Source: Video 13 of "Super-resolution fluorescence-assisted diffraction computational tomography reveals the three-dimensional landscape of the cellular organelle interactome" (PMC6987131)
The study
The authors built a microscope combining label-free 3D optical diffraction tomography (ODT), which maps refractive index, with super-resolution fluorescence (Hessian SIM), and used it to follow organelles in living cells.

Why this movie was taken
It belongs to a set on how mitochondria behave near other organelles (Figure 4d), here in a resting, untreated cell, most likely COS-7 (the line is not stated for this clip). ODT only, no fluorescent label. Grey level is refractive-index difference (Δn, -0.013 black to 0.027 white). From separate labelling, the paper assigns worm-like grey segments to mitochondria, the brightest vesicles to lipid droplets, larger and less bright vesicles to late endosomes/lysosomes, and faint tubules to endoplasmic reticulum; vesicles darker than the cytosol are called dark-vacuole bodies. Single panel, zoomed region; about 5 s per frame, clock (min:s) 00:00 to 08:15. Scale bar 1 µm.

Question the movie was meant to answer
When mitochondria, lipid droplets and lysosomes lie close together, how do their positions and shapes change over time?

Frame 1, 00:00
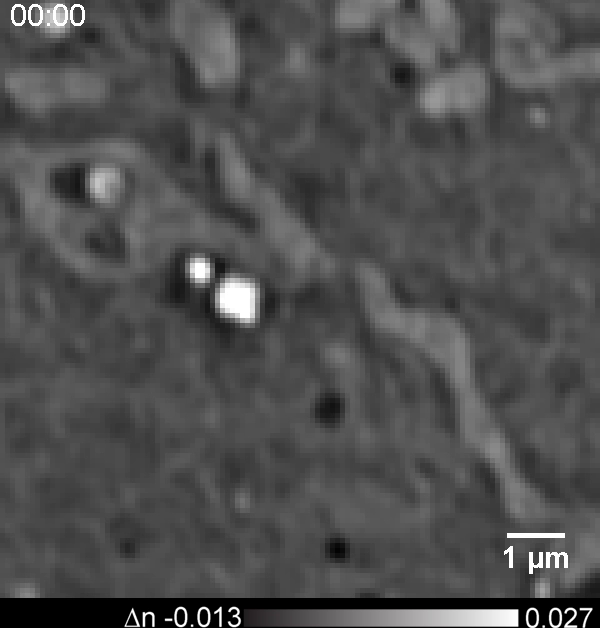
This small patch of cytoplasm in a living, untreated cell holds several organelles that trade lipid and signals where they touch. Mitochondria, dense with protein, stand out from the cytosol by refractive index alone. Lipid droplets, packed with neutral fat, are the densest bodies here and can supply fatty acids for mitochondrial oxidation. Late endosomes and lysosomes degrade cargo. In mammalian cells, motors carry these organelles along microtubules, and ER contacts help set where mitochondria divide. The movie asks whether such neighbours stay together, and whether their shapes change as they do.

At the start, two elongated mitochondria lie almost end to end, the longer about 5 µm and bent, with their facing tips roughly half a micrometre apart. One frame cannot say whether they have just divided, are about to fuse, or are joined by a thin bridge outside this plane. Two lipid droplets, about 0.8 and 0.4 µm wide, sit nearly touching beside the shorter mitochondrion; their dark rims may be partly a reconstruction effect. Nearby, a curved, probably mitochondrial, band surrounds a moderately dense vesicle, possibly a lysosome, which abuts a dark-vacuole body. Other dark-vacuole bodies, with watery, low-index contents, lie alone in the cytosol.

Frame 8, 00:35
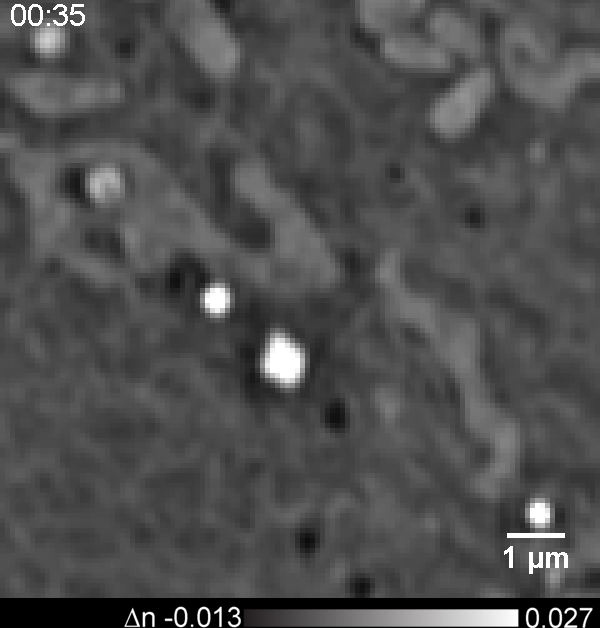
The two lipid droplets separate, so their closeness at the start was not a lasting bond. For about 25 s they moved as a pair, swinging toward the shorter mitochondrion and back, which suggests a shared tether or track. By 00:30 both were heading away, each having moved about 0.75 µm; the larger droplet, smeared because it moved during acquisition, then went another 0.7 µm while the smaller one stopped, until their centres were about 1.6 µm apart, up from 0.8. Two directed steps of that size in 10 s suit a motor on a microtubule better than diffusion, though cytoplasmic flow remains possible.

The mitochondria come closest at 00:05, when a faint signal, no stronger than the cytosol's own texture, spans their facing tips. It is gone by 00:10, and the tips then draw apart to about 0.8 µm, so no fusion followed. A third droplet reached the longer one's far end by 00:10, and that end later retracted into a hook; a causal link is unproven. The shorter mitochondrion now looks continuous with the curved band, so the two may be one hairpin-shaped organelle. The possible lysosome and its dark-vacuole neighbour inside that band barely moved, unlike the droplets.

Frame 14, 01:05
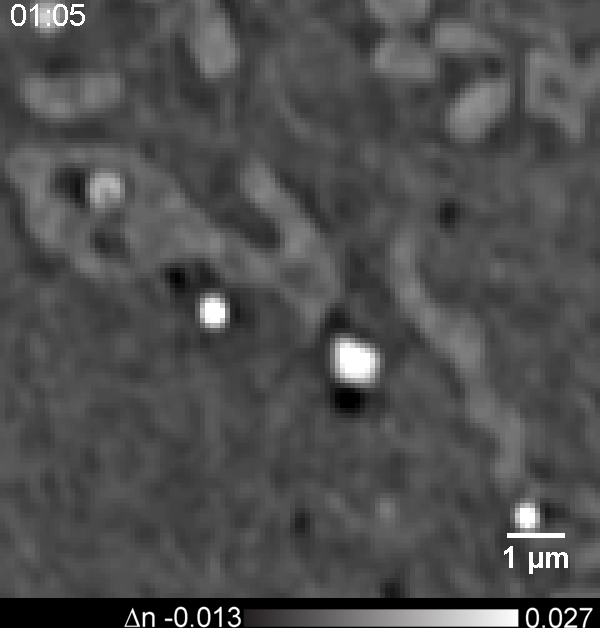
The larger lipid droplet travels in two phases, which strengthens the case for motor-driven movement. It crept about 0.4 µm over 25 s, then jumped roughly 0.9 µm between 01:00 and 01:05, probably as motors engaged fully or a tether let go. The smaller droplet did not follow: it swung about half a micrometre to the shorter mitochondrion's edge and back. Such different motion in neighbours argues against bulk cytoplasmic flow. Their centres are now 2.6 µm apart.

The larger droplet gained a new neighbour. A dark-vacuole body closed in by 00:55, parted briefly, and now abuts it again; whether they are bound is unknown.

As the droplet jumped, the shorter mitochondrion's bend sent a narrow point toward it. This could be a contact-site pull, but timing in one frame does not prove that. The longer mitochondrion's hook straightened toward the third droplet, so that retraction was reversible. The possible lysosome and its partner remain together in their mitochondrial enclosure.

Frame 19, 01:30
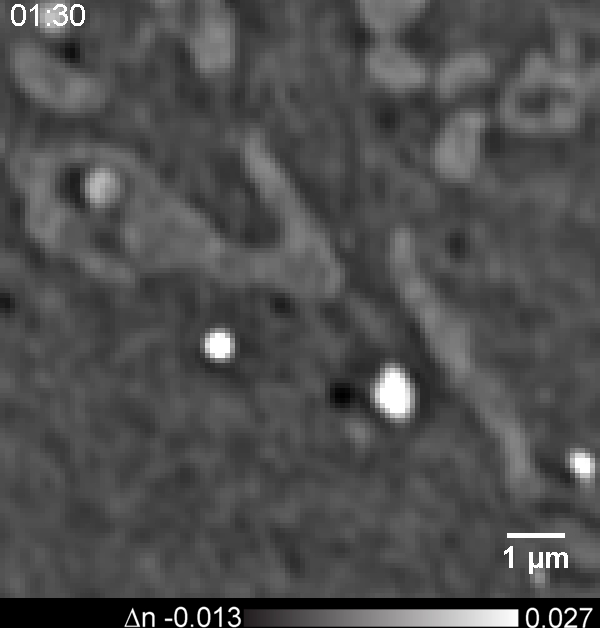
The larger lipid droplet reverses direction, as organelles do when opposing motors compete or trade control. By 01:10 it had jumped about 0.75 µm back beside the shorter mitochondrion's bend, and it lingered until 01:20. It then left in two steps of roughly 0.9 µm. The smaller droplet touched the same mitochondrion by 01:15 and stepped away before the larger one left, so the two visits overlap but the departures are independent. Their centres are now about 3 µm apart.

The dark-vacuole body beside the larger droplet hardly moved while the droplet swung around it, so the two are not rigidly bound.

The bend's narrow point had retracted by 01:20 and did not re-form when the droplet left again, which weakens the contact-pull idea. Its connection to the curved band is now broad, supporting one hairpin-shaped mitochondrion, and its free arm has extended about half a micrometre.

The third droplet jumped 1.4 µm by 01:25, as a thin extension briefly appeared at the longer mitochondrion's end; this could be mitochondrial or ER.

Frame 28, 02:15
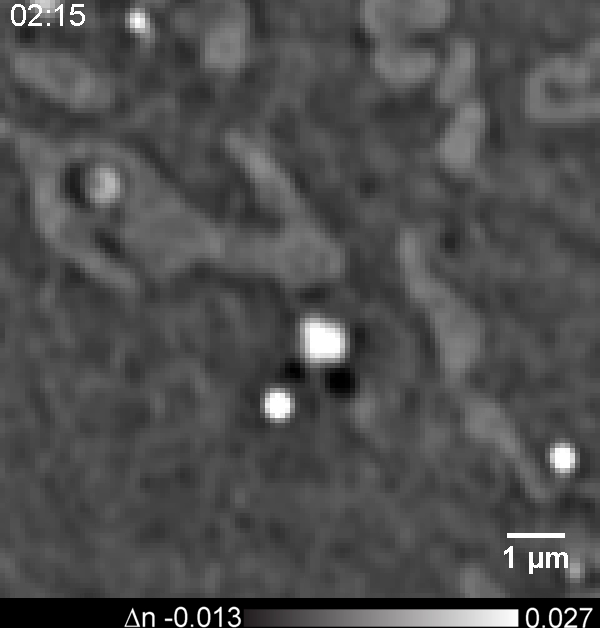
The droplets now reconverge by taking turns, so their separation was as temporary as their first pairing. The smaller one moved first, about 1.4 µm by 01:40, then stayed near the dark-vacuole body. The larger one lingered until 02:00, then moved about 0.6 µm by 02:10 and 1.2 µm more by 02:15, back toward the hairpin mitochondrion's bend. Their centres are 1.4 µm apart, down from 3.1. Alternating pauses and bursts fit motors that engage intermittently on shared tracks; a capturing tether is possible. A second dark-vacuole body, beside the smaller droplet at 02:05, now lies between the two, while the first has barely moved.

The longer mitochondrion develops a narrow waist. By 02:05 its middle had thickened above a thin neck, and from 02:10 a faint gap separates it from the far segment. This could be a fission-type constriction, though a bridge leaving the imaged plane would look the same. The larger droplet had lingered roughly 0.6 µm from that stretch until 02:05, without visibly touching it, and was gone as the gap opened; the third stays beside the far end.

Elsewhere, two short, probable mitochondria have come end to end, without proof of fusion.

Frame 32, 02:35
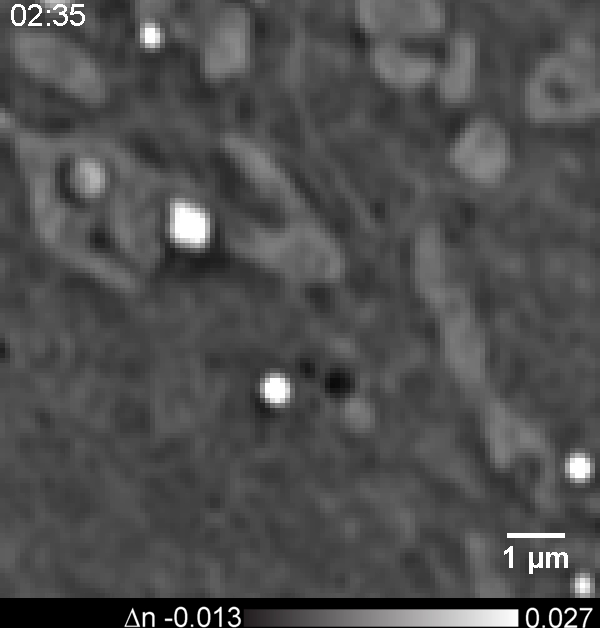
The larger lipid droplet ends its reunion with the smaller one and travels to the hairpin mitochondrion's narrow bridge. It covers about 3 µm in 20 s, alternating steps near 1.2 µm with steps near 0.4 µm, which again fits intermittent motor pulling. The smaller droplet stays by the two dark-vacuole bodies, so no capturing tether held the pair; their centres are 3.2 µm apart.

The droplet reached the bridge's edge by 02:25 and from 02:30 sits where the bridge ran. The mitochondrion may be pinched, displaced or simply crossed at another depth; the droplet's strong signal and dark rim could also hide a thin link, so division is unproven.

The longer mitochondrion's faint gap has closed by 02:30 into a slender continuous strand, weakening the fission reading. Its far end now forks beside the third droplet.

The two short mitochondria have parted rather than fused. One became compact and rounded, perhaps by contracting or tilting.

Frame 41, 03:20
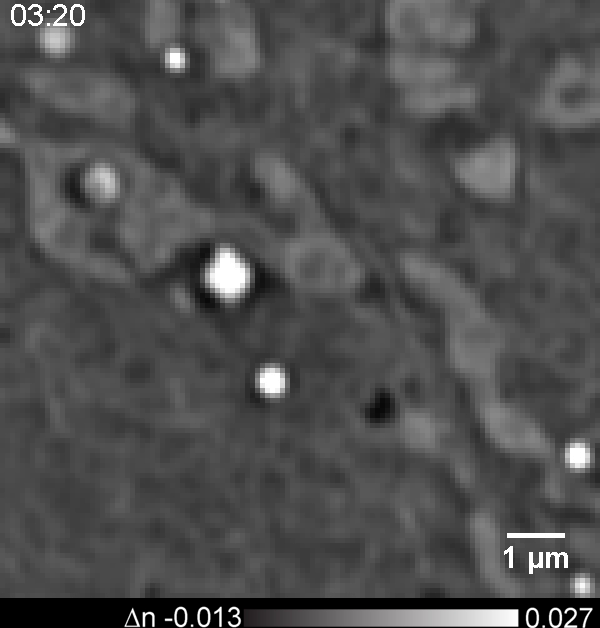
The larger lipid droplet leaves the hairpin mitochondrion's bridge, and a faint strand now seems to span the place it occupied. This favours the droplet hiding or displacing the bridge over cutting it. The droplet moved about 1.2 µm between 02:45 and 02:50, crept some 0.75 µm back toward the bridge by 03:15, then stepped 0.4 µm away again, never leaving the mitochondrion's side. A flexible contact could hold it there, or its motors may alternate weakly.

The smaller droplet stays put while its larger dark-vacuole neighbour moves 0.8 µm away, mostly between 02:40 and 03:00, so these two are not firmly bound either. A moderately dense vesicle stays next to that dark-vacuole body while swinging around it, which suggests a flexible tether or a shared track.

The hairpin's bend now looks ring-like, perhaps curled or swollen, and its free arm has thinned near the bend. The longer mitochondrion stays continuous; its near end bends toward the hairpin, halving their gap to about 0.7 µm, and its far-end fork has resolved into a taper toward the third droplet.

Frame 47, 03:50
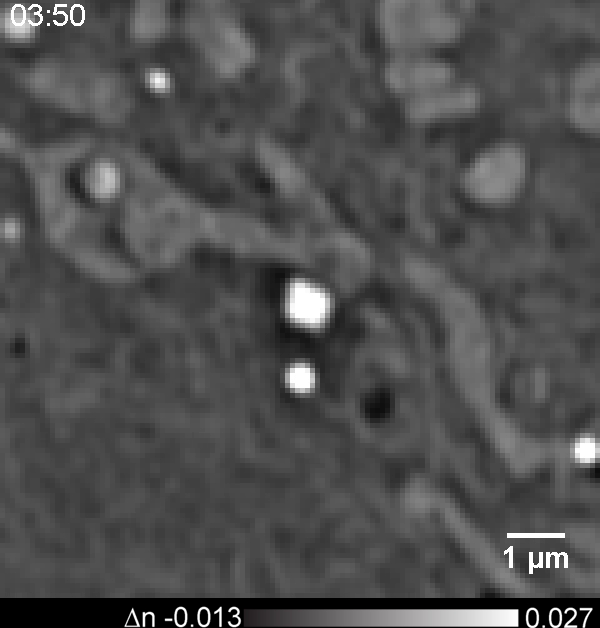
The hairpin mitochondrion sends out and withdraws a thin tubule within about 15 s. Its bend lengthens by 03:35; at 03:40 a tapering process over 1 µm long reaches the smaller lipid droplet; by 03:45 only a stub remains. In other cells, kinesin pulls such tubules along microtubules, probably the mechanism here, with recoil when the pull ends. The bend's ring shape opens out meanwhile, so it was a flexible, passing form. Whether the tip bound the droplet is unknown; any contact was too brief to show lipid transfer.

The larger droplet creeps along the mitochondrion, then jumps about 0.9 µm between 03:45 and 03:50, after the tubule had withdrawn. The droplets' centres are now 1.3 µm apart, down from 2.0. Its departure exposes a broad, continuous bridge, strongly favouring an undivided mitochondrion.

The moderately dense vesicle leaves its dark-vacuole neighbour by 03:30, so any tether was temporary, and now sits by another mitochondrion's tip. The longer mitochondrion's waist has evened out, further weakening the fission reading.

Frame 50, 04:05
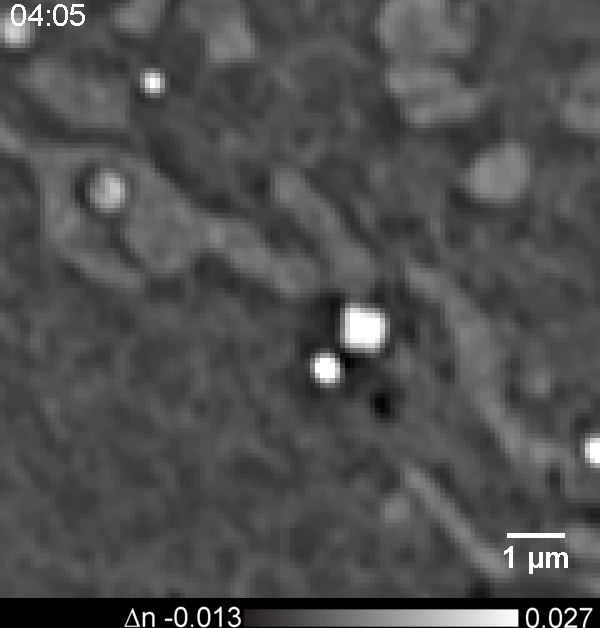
The two lipid droplets travel together again and then close up, as if sharing a track or a loose link. The larger one slows as it passes the hairpin mitochondrion's bend, covering about 0.75 µm, then 0.3, then almost nothing, while the smaller one follows more slowly. By 04:05 the larger has stalled at the bend and the smaller takes a final step toward it, bringing their centres to about 1.0 µm. Their flexible spacing rules out a rigid bond. The nearby dark-vacuole body barely moves.

The hairpin's arms now look nearly separate. They still join at 04:00, but by 04:05 only a faint zone links them, so the continuity seen at 03:50 may not have lasted. This could be early fission or a bend tilting out of plane; one frame cannot decide, and the adjacent droplet may be coincidental. The free arm has thickened and its tip has drawn back about 0.6 µm toward the bend.

The moderately dense vesicle has slipped off the other mitochondrion's tip but lies only about 0.6 µm from it, so the two remain neighbours, perhaps through a loose contact.

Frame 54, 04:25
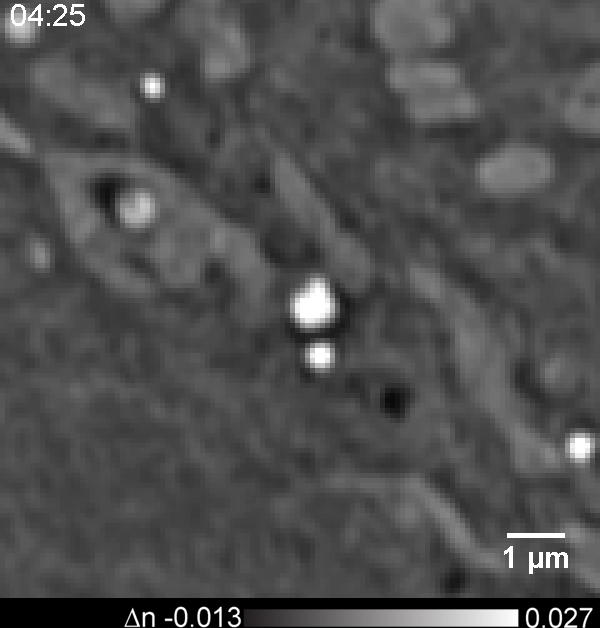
The larger lipid droplet moves in between the hairpin mitochondrion's two arms, which now look like separate organelles. It jumps about 1.25 µm by 04:10, then mostly stays, probably held by a contact or with its motors disengaged. The smaller droplet follows in short steps, and their spacing widens to 1.4 µm before closing to 0.9, again a loose association. From 04:15 the larger droplet looks pear-shaped; surface tension normally rounds droplets, so a small third droplet may be attached.

The curved band's end shortens and by 04:25 bends away from the free arm, with the droplet between them. This strengthens the case for division, but a thin link hidden by the droplet remains possible, and the droplet entered after the link had already faded, so it need not be the cause.

The possible lysosome drifts 0.6 µm within its enclosure, exposing its dark-vacuole partner. Another mitochondrion's tip gains a faint strand over 1 µm long, either a mitochondrial tubule or ER.

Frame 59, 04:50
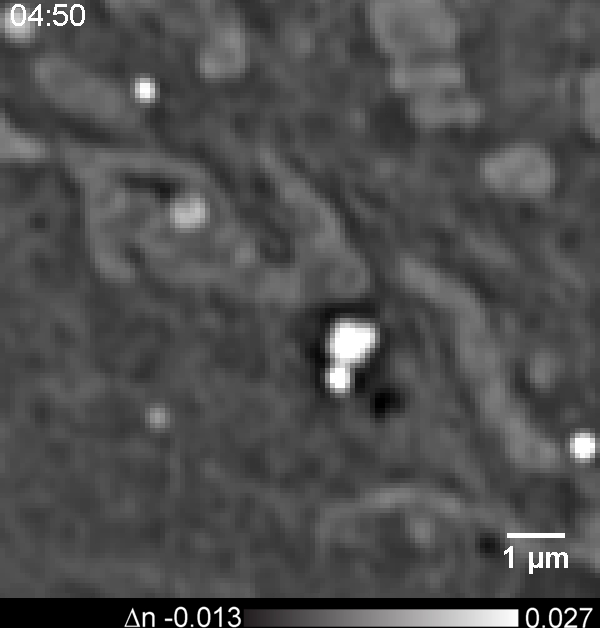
The hairpin mitochondrion's two arms are joined again, so the division proposed at 04:25 now looks unlikely. They stay apart until 04:40. By 04:45 the curved band's end swings over to the free arm, and at 04:50 a broad bend unites them. In that same 5 s step the possible lysosome inside the enclosure jumps about 0.9 µm and its dark-vacuole partner draws out into a streak, so the whole mitochondrion may have rolled or tilted with its contents. Motor transport of the lysosome, and division followed by rapid refusion, remain possible; a matrix marker would be needed.

The link returns as the larger lipid droplet withdraws, about 0.3 µm by 04:45 and half a micrometre more by 04:50. The smaller droplet now touches it, their centres about 0.65 µm apart. The larger one's bulge shifts around its surface, favouring a small docked droplet over a deformed one.

The other mitochondrion's thin strand lengthens to over 2 µm beyond its former tip by 04:35 and becomes as dense as its stem, which favours a mitochondrial tubule over ER. At 04:40 a gap opens in it beside a small dark-vacuole body. The tubule may have severed there or dipped out of plane.

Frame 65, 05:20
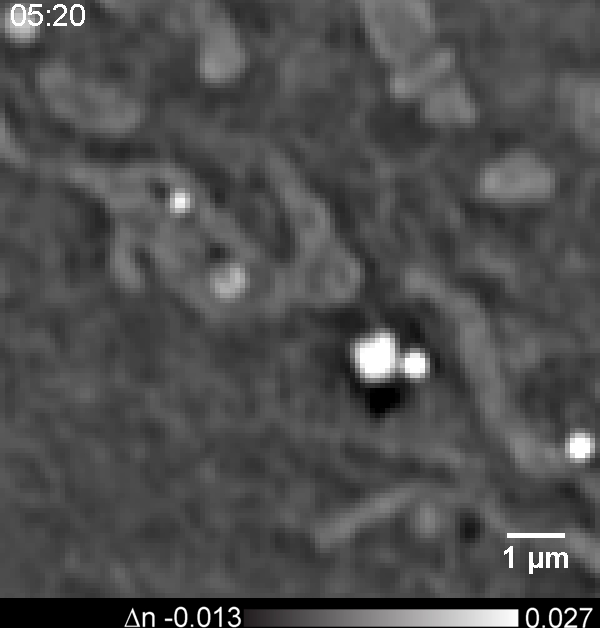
The two lipid droplets now behave as a docked pair, matching the roughly 30 s of their first pairing. The smaller one rolls around the larger, mostly by 05:00, yet their centres stay about 0.65 µm apart, so a flexible contact probably holds them without fusion. From 05:05 both travel about 1 µm toward the longer mitochondrion, as if moved together. The larger droplet's bulge is no longer clear; a small partner may have merged or left the plane. The dark-vacuole body barely moves, and from 05:15 the larger droplet abuts it.

The possible lysosome runs about 1.8 µm in 10 s, then stops near the enclosure's end beside the hairpin's bend, fitting motor transport followed by capture or motor release. The streak behind it becomes a compact dark spot at its new position, favouring a towed soft compartment over a cleft.

By 05:15 a small droplet vanishes from beside another mitochondrion and one appears inside the enclosure, 2.4 µm away. A fast run past the mitochondrial band is plausible, but identity is unproven. The hairpin stays joined throughout, further weakening division.

The other mitochondrion's thin strand shortens to a rod, still with a gap beside the small dark-vacuole body.

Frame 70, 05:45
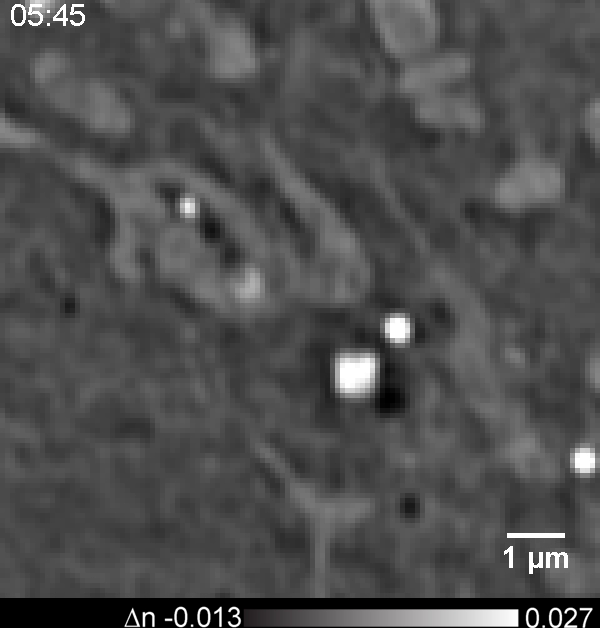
The docked lipid droplets hold together until 05:35 and then come apart, so their contact lasted about 45 s and ended without fusion. They part by taking turns. The larger one jumps about half a micrometre by 05:40, then the smaller one steps about 0.7 µm toward the hairpin mitochondrion's bend by 05:45, leaving their centres 1.1 µm apart. Separate motor pulls probably overcame a weak tether. Meanwhile the larger droplet swings around the dark-vacuole body it abuts: it shifts about 0.9 µm back and forth, yet their centres stay near 0.7 µm, which suggests a second flexible contact.

The other mitochondrion's slender rod is continuous with its stem again at 05:30, so the earlier gap was probably tilt or masking rather than severing. It then reshapes into a three-armed junction, clear by 05:40. A branched mitochondrial tubule fits its origin; an ER three-way junction, which in other cells forms by atlastin-mediated fusion, would look similar. The small dark-vacuole body travels about 0.9 µm alongside it by 05:30, then nearly stops.

In the enclosure, the low-index spot lengthens again into a streak between the small droplet and the possible lysosome, which moved only 0.3 µm. That reopens the cleft explanation I had disfavoured. The longer mitochondrion looks fainter and broader, probably tilting out of plane.

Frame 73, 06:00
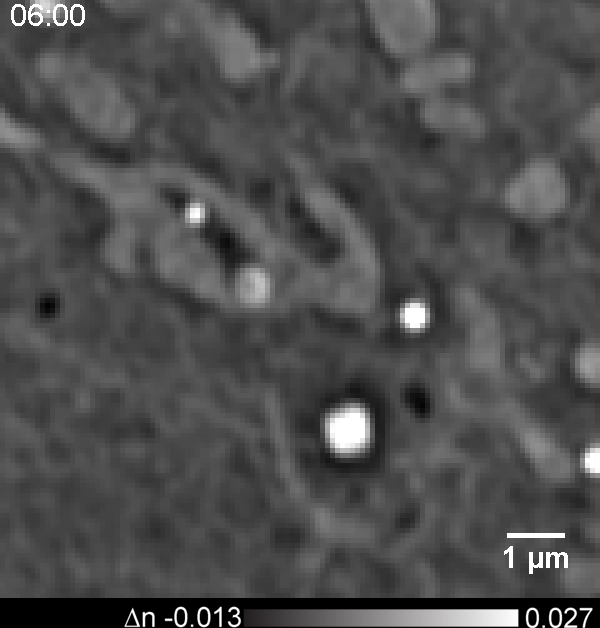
The larger lipid droplet breaks away from its former partner, confirming that their docking has ended. It moves about 0.75 µm by 05:50 and 0.4 µm by 05:55, then slips slightly back, as if motors pulled and then disengaged. The smaller droplet only creeps beside the hairpin mitochondrion's bend, so their centres are now 2.3 µm apart. The dark-vacuole body still abuts the larger droplet at 05:50, but the droplet has pulled free by 05:55, so that contact lasted about 35 s; the dark-vacuole body then shifts about 0.35 µm farther off.

The slender tubule's upper arm swings upright and lengthens as its lower arm fades, leaving a curved strand. The three-armed form was therefore brief or tilted out of plane; the larger droplet comes near but does not visibly touch it.

The longer mitochondrion loses its faint near strand by 05:55 and shows a narrow waist again by 06:00. Because an earlier gap closed, tilting is as likely as fission. The hairpin stays joined while its free arm's tip draws back. Its inner gap is also dark, supporting the cleft explanation for the enclosure's streak.

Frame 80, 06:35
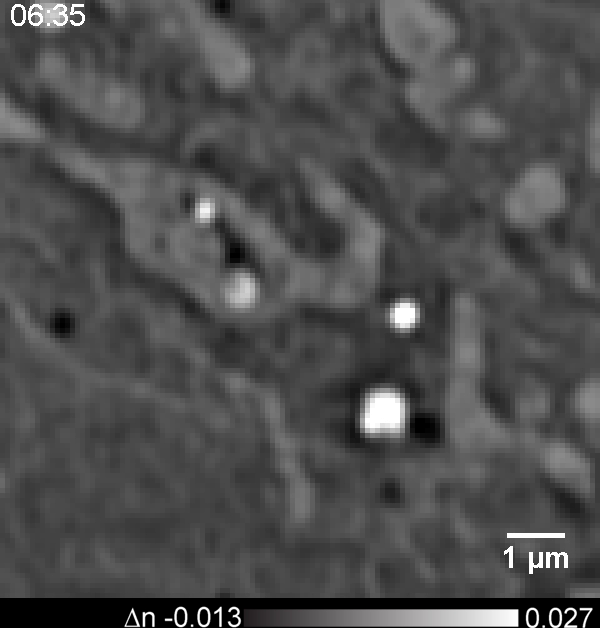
The larger lipid droplet and its dark-vacuole neighbour come together again and this time move as a pair. The dark-vacuole body closes in by 06:20 while the droplet lingers. From 06:25 both shift about 0.3 to 0.4 µm the same way and end up abutting. A contact-site tether, simple pushing or a shared track would each explain this, but a second meeting of the same two favours some affinity over chance. The smaller droplet stays beside the hairpin mitochondrion's bend, so the two droplets' centres narrow from 2.3 to 1.7 µm.

The longer mitochondrion's waist of 06:00 has filled in by 06:20 as a continuous elbow, again arguing against fission. By 06:35 its near arm has straightened, while a fainter neck appears on the far side of the elbow. The far segment shifts about half a micrometre outward as the third droplet leaves the field, so stretching or tilting could thin that neck.

The slender tubule's upper end now lines up with long, thin strands, as an ER network would, though its growth from a mitochondrion's tip keeps the mitochondrial reading open.

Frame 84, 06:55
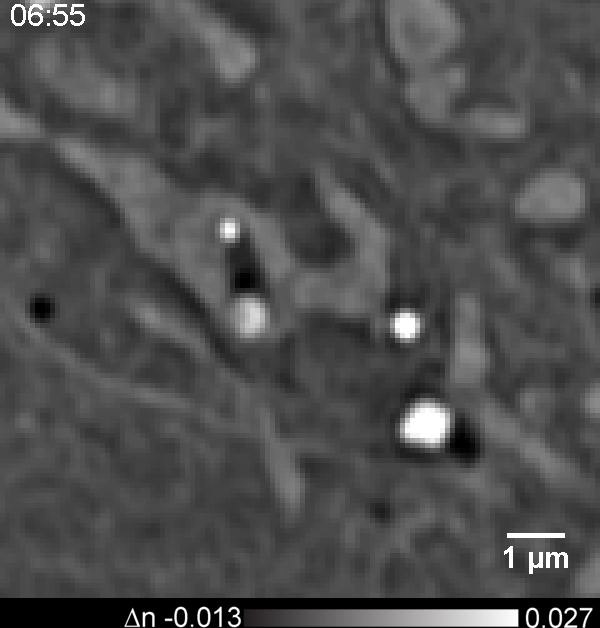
The larger lipid droplet and the abutting dark-vacuole body keep moving as a pair, now about 0.75 µm toward the longer mitochondrion's elbow: a creep to 06:45, a near pause, then about 0.35 µm by 06:55. Matched pauses and steps strengthen the case for a tether, though pushing remains possible.

As they arrive, the mitochondrion changes at that spot. The broad elbow has narrowed by 06:55 to a faint gap between a shortened, bulbous near arm and a thin far strand. The pair may be displacing or hiding the elbow; fission is possible, but earlier gaps closed. The hairpin's free arm shows why caution is due: it looks detached at 06:45 and is continuous again by 06:50, more like tilting than division and refusion.

In the enclosure, the small droplet and possible lysosome shift about 0.5 µm together, mostly after 06:45, still 1.5 µm apart. The low-index region between them lengthens, which fits either a linked soft compartment or a cleft carried along with its shifting surroundings.

